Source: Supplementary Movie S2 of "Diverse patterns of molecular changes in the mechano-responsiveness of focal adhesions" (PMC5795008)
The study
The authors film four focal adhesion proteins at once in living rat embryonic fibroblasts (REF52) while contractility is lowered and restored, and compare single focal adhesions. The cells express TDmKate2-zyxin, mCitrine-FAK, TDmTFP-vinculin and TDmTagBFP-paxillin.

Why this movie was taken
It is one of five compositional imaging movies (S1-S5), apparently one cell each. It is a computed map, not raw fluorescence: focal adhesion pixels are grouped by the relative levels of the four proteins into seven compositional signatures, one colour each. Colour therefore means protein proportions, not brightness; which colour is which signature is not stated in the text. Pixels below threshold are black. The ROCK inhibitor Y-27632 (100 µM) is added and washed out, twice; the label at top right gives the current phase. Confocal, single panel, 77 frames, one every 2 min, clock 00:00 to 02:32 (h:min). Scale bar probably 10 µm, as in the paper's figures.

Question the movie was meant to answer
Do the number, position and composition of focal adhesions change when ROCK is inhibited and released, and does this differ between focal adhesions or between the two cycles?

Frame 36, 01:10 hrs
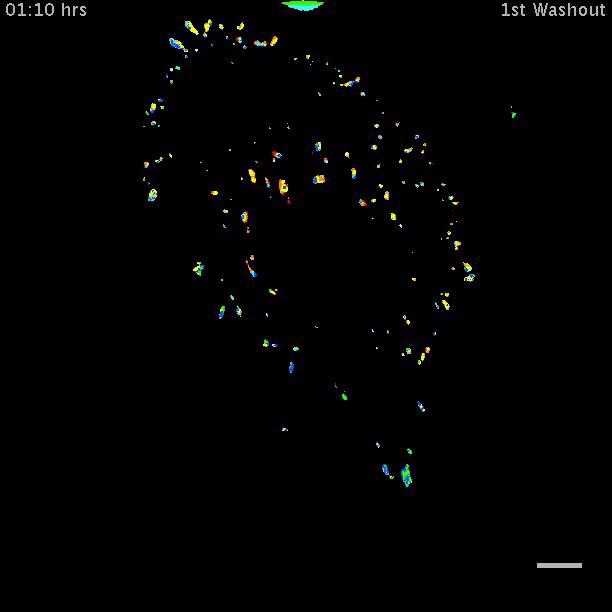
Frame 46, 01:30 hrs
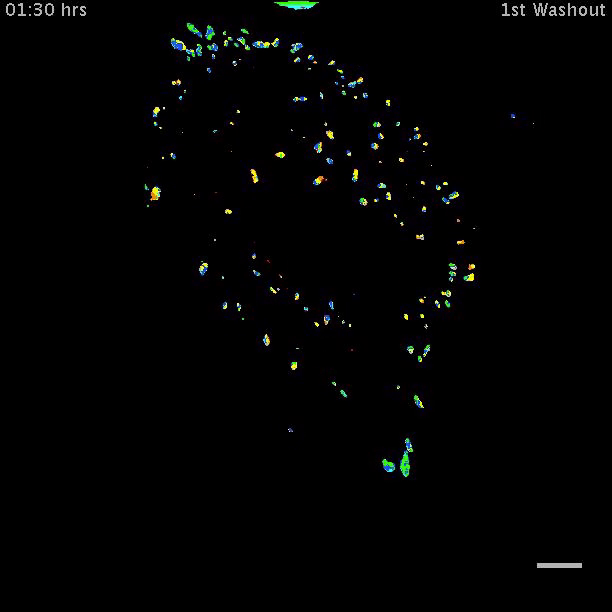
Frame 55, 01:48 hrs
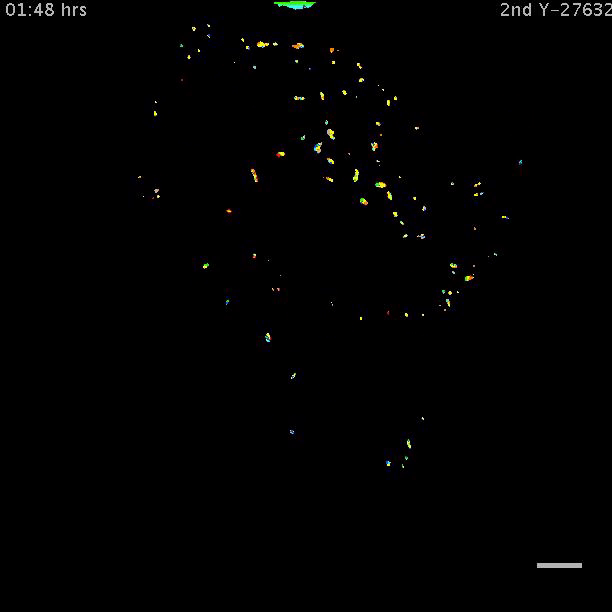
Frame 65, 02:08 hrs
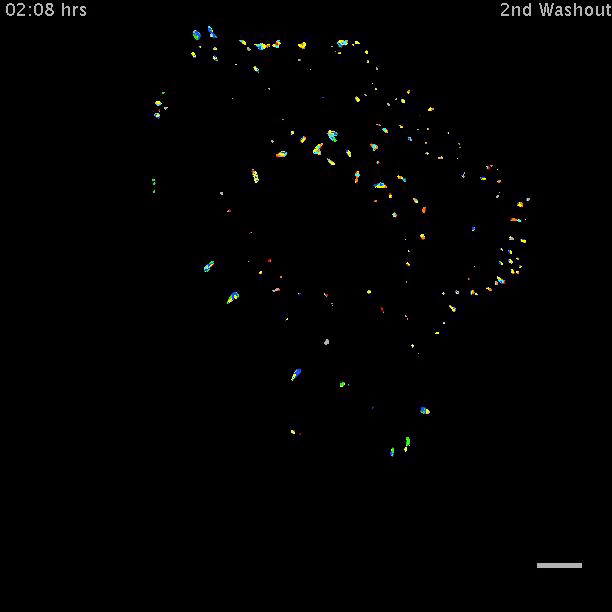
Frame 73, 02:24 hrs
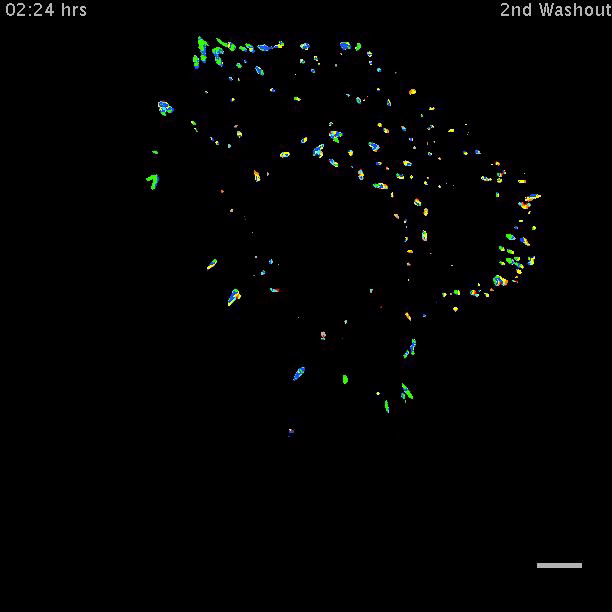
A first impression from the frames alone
Recovering adhesions pass through compositional signatures in a repeated order. Seen: in both washouts, corner plaques start in mixes common under the drug. They then become rich in an intermediate pair of signatures, and only later in the signature that dominates large plaques at the end (about 02:08 to 02:24 in the second washout, weaker but similar after 01:00). The tip plaque makes a similar passage in less than 10 min at 01:00-01:10. Inference: the four proteins may return sequentially rather than together, and drug loss need not retrace the same path. If so, assembly and disassembly would show hysteresis. The notes describe regional mixes but not this repeated order. A continuous ratio axis cut into neighbouring classes could produce the same sequence.

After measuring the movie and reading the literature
Returning adhesions usually turn zyxin-rich in steps
When contraction returns after drug washout, cell anchoring sites usually step through colour classes in the same order (whole-cell order in 9 of 10 washouts, five cells), but a gradual rise in one protein, zyxin, is enough to give that order, and the paper already plots the underlying loss-and-recovery loop.

Two tests come first. The claim that proteins return one after another needs raw four-channel intensities, which are not available. The claim of hysteresis at matched plaque area came out mixed: 5 of 5 cells in the first cycle, 1 of 5 in the second. The tip plaque's "under 10 min" passage was not confirmed; green dominates there only at about 01:20.

What is seen. Focal adhesions need pulling force; they shrink when ROCK is blocked and rebuild on washout. In the corner, yellow rises first, then blue, then green, and in the second washout green overtakes blue at 02:16-02:18. Over five cells, the full order appears in 9 of 10 washouts, with green last in 10 of 10. In tracked plaques blue follows yellow in 111 against 38, and green follows blue in 116 against 42: a tendency with many exceptions. Under drug the pooled order reverses (16 against 116; 16 against 64), but only 6 of 10 drug phases show it fully, and the main movie does not show it cleanly. Colour compression did not create blue in any of 35 test frames.

What it means. In the paper's key, orange, yellow, blue and green hold increasing zyxin, while the others differ less. Letting zyxin alone rise sent every simulated plaque to green, 99.9% through blue just before. A graded ratio cut into classes is therefore sufficient. This is inference: it does not exclude further sequence among FAK, vinculin and paxillin, which these colours cannot reveal.

The loop. At equal zyxin index, the yellow share relative to cyan is higher in loss than recovery in 9 of 10 cell-cycles by sign, but clearly so in only 5, and clearly opposite in S1 cycle 1. Compression can enlarge the difference.

What was known. Fig. 5B and S9 of the source paper plot average zyxin-vinculin paths as open loops, with less vinculin at the same zyxin on the washout branch, and the text raises hysteresis. Fig. 3E gives the signatures at 14 and 28 min, green strongest late. Fig. 6B shows zyxin is usually, not always, the strongest responder. PMC3767655 reports zyxin leaving first and vinculin among the last under the same inhibitor.

Verdict: a repeatable tendency in five cells, sufficiently explained by a zyxin axis, plus a loop the authors already plot. The yellow/cyan split is a small, unproven remainder.

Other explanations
1. Four proteins returning in a discrete sequence (about 10-15% as the cause of the order). For: published loss times differ, zyxin 7-8, paxillin about 16, FAK/vinculin 25-28 min (PMC3767655). Against: A, B and C differ mainly in zyxin, so this order cannot reveal when FAK, vinculin and paxillin return; no sequence is needed in simulation. Not excluded: untested without raw channels.

2. Size effect. For: bigger adhesions hold more A (Fig. S6). Against as sole cause: at fixed area the index still moves with treatment, e.g. S3, 64-200 px, 0.63 untreated to 0.34 late drug.

3. Colour blending or compression. For: about half of coloured pixels are impure; grey is 43% in S2 against 2-7% in Fig. S6; simulated compression shifts C/(C+E) by up to about 0.13, often upward in drug and downward in washout, so it can enlarge the loop. Against for the order: false blue was 0.00 in 35 of 35 test frames.

4. Bleaching or channel drift. For: the correction holds total protein intensity constant and cannot exclude slow redistribution. Against: untreated C/(C+E) drift is 0.07 or less in all five cells.

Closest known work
Nearest: PMC5795008 (source, opened). Same cells; averaged loss-recovery loop and signature abundance at 14 and 28 min. Not there in what I read: transition counts, the named order, the yellow/cyan split per cell.
PMC3767655 (opened in part): Y-27632 at 10 µM; zyxin/VASP leave first (7-8 min), then talin, paxillin, ILK, then FAK, vinculin, kindlin-2. Same: zyxin first in loss. Differs: one or two proteins per cell; no recovery order in the passages searched.
PMC6639384 (not opened; abstract): zyxin and VASP exchange more transiently than paxillin and vinculin.
PMC8112686 (not opened; abstract): zyxin dissociation and traction force.

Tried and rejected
Matched-area hysteresis: 5 of 5 cells in cycle 1, 1 of 5 in cycle 2.
Clean tip passage in under 10 min: not found.
Clean reverse order under drug in every cell: 6 of 10.
Uniform loop in all cells: S1 cycle 1 opposes it.
First colour classification included the scale bar as grey and blended pixels; repeated with measured palette, near-pure and strict interior pixels.
Order of FAK, vinculin and paxillin return: cannot be run from class labels.
Published recovery order after washout: not found in 7 searches.

